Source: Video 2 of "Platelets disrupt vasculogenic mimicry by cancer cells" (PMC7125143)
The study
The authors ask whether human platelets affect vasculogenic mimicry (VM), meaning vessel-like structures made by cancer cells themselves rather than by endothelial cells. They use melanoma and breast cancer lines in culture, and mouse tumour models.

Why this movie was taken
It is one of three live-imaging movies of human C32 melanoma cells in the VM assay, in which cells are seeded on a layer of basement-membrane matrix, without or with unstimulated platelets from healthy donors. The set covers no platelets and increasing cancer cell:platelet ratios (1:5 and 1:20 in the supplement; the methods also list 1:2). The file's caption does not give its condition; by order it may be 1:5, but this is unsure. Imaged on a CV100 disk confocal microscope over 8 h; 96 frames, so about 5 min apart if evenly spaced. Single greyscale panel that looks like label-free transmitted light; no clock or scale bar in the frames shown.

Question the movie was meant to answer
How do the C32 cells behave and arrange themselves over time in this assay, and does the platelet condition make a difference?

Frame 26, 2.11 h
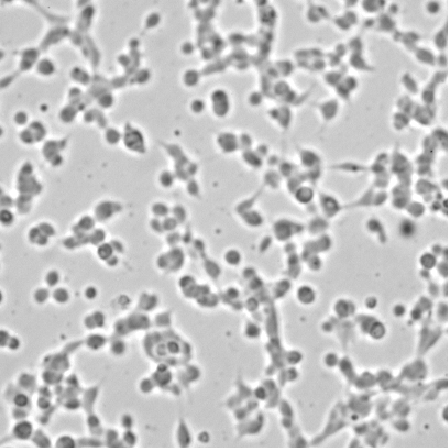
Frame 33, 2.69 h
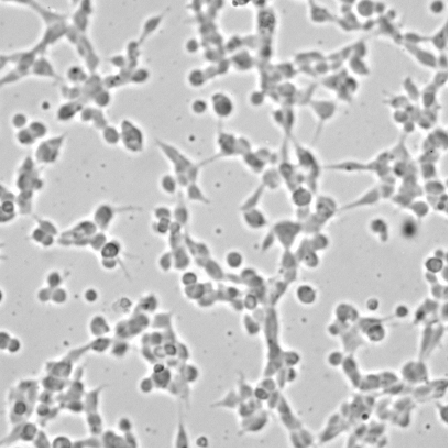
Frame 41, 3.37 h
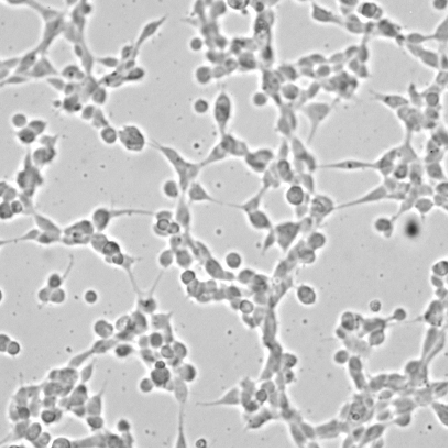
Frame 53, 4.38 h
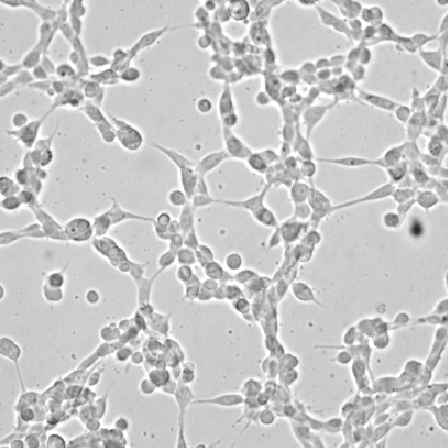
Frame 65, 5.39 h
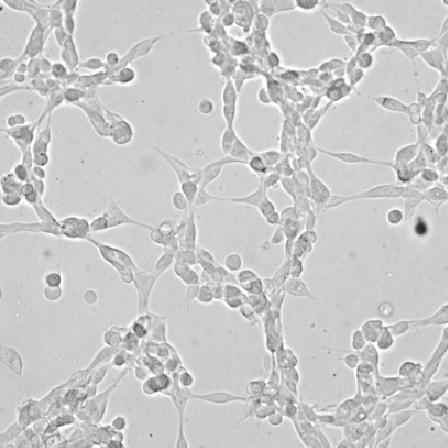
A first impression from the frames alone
The large mesh gap dilates on several sides, and non-spreading bodies on or in the gel seem to move outward with its rim. Seen: the two bridges above this gap shift up and the cord below shifts down. The pear-shaped cell on its left border draws toward the cord, and cells on its right border move out of the close-up. An isolated round cell low in the gap never spreads, yet it drifts down and to the right by about one to two cell diameters. A dark out-of-focus body near the upper right drifts right by roughly one diameter, mostly between about 2.7 and 6 h. A small speck near the middle of the gap looks almost still from about 4.3 h. Inference: bodies without visible protrusions are carried outward, so the gel itself may be strained or pulled toward the cords. Mesh growth would then include passive stretching of the gap as well as bridging. It would also explain why bridges lengthen without pulling groups together. A uniform magnification change around the image centre should have moved the central speck too, but the speck may lie on the dish or optics.

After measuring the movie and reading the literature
Gel between melanoma cords seems to stretch
As melanoma cells gather into vessel-like cords, specks and round cells in one large gap spread apart, which suggests that the gel surface there is being stretched, although what pulls it was not tested and some border cells move against the specks.

What is missing comes first: no movie tests force. There are no embedded beads, inhibitors or release, and the movie without a network still shows some spreading. The cause of the motion is therefore inferred.

Melanoma cells on a basement-membrane gel gather into cords around empty meshes. The first reader saw bodies without protrusions drift outward with the border of one large mesh, and suggested that the gel is stretched. In that mesh both named bodies move: a dark body by 19 px and a low round cell by about 27 px, partly read by eye. The central speck is nearly still after about 4 h, as the reader said, but it moved earlier, so it is not on the optics. Between frames 25 and 61, 11 of 11 speck tracks (10-11 objects) move right, and they fan apart at 0.084 per hour (CI 0.069-0.117; 0 of 5000 shuffles). The fan is visible in kymographs.

One translation plus scaling explains at most 17% of the variance, although neighbouring specks move together; a synthetic zoom is recovered at 0.94. Drift and focus are not the main cause.

The wider claim is weaker. In each time window only 1 or 2 of 4 gaps have a divergence clear of zero. Specks move toward the nearest cells only 55-61% of the time. Video 3, which forms cords, repeats strong local fanning. Video 1, which does not, has about half the speed and a lower maximum, but a similar early median divergence (0.027 against 0.032 per hour). Some background expansion of the gel is therefore possible.

'Outward with the rim' is also only partly right. On the left border cells retract left while the few specks beside them stay or move right. That contrast rests on two to four specks and an unvalidated flow measure. Early gap area grows faster than the gel strains, but the area is inflated by halo; late area is flat while specks still spread.

The source paper's C32 figures, supplement and searched passages report branch counts and no gel motion. The nearest opened paper, PMC6834294, tracked matrix features around expanding holes made by contracting cells on Matrigel and named mimicry assays; PMC6327038 showed beads drawn under endothelial cords. What remains is a new case in one C32 gap, plus a tentative sliding border. Beads fixed at known depths, with and without blebbistatin, would decide.

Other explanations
(1) Stage drift, magnification or focus shift as main cause: about 4%. For: strong focus drift, and a common speck drift of 0.3-1.1 px/h. Against: translation+scale R2 at most 0.17; a round cell in the left gap moves about 4 px. (2) Cells crawling over a still gel: not sufficient, since passive specks diverge; likely a contributor, notably at the left border. (3) Medium flow or loose debris moving along the surface: about 12%. Coherent, gap-specific directions argue against it, but no bead is known to be embedded. (4) Gel swelling, settling or other background expansion: about 14%. For: Video 1 has an early positive divergence of similar median without cords. Against: the right gap is about three times that value, and directions differ between gaps.

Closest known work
Nearest: PMC6834294 (passages opened). Matrigel patterning assay calibrated with A431 carcinoma cells; recognisable ECM features tracked around expanding holes; contraction-driven elastoplastic creep; blebbistatin and Y27632; wounds expand on puncture; the discussion names tumour-cell vasculogenic mimicry assays. Same: gaps expand and matrix moves. Left as new: C32 melanoma, and border cells moving opposite to nearby specks on one side. PMC6327038 (passages opened): embedded beads in Matrigel drawn beneath endothelial cords, reduced by crosslinking; differs in cell type and in using real beads. PMC4133044: abstract opening only, a mechanical feedback model. Vernon 1992: seen only as a reference in PMC6834294, not opened.

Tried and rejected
Whole-frame translation+scale (rejected; positive control). Focus class as a depth proxy: no consistent order across movies, so no depth claim. Divergence in left and upper-left gaps: every CI includes zero. Late gap area: the mask leaks at frame 73 (31246 px), then area is nearly flat (20398 to 20582 px, frames 79-91) although speck divergence is 0.040 per h over 61-96, so late area growth does not support stretching and was not used. Rim flow in frames 61-95: three lower-left seeds move inward (-2.7 to -5.1 px/h), having landed beyond the gap; the flow method was not validated against hand tracks. Left-border contrast: early it rests on about two specks beside the left rim (+0.5 and +1.5 px/h) and one or two at lower left (+3.3, +3.7); after subtracting common drift the nearer ones are about zero, and later one upper-left speck moves left (-0.4 px/h). Central speck: early speed is 0.5 px/h in the speck tracks but about 2 px/h in the smoothed track. Three of the round-cell centroid tracks failed at contrast inversion. Platelet dose against gel motion: untestable, one movie per condition, unlabelled. A re-fit with the possible duplicate speck removed was not run.

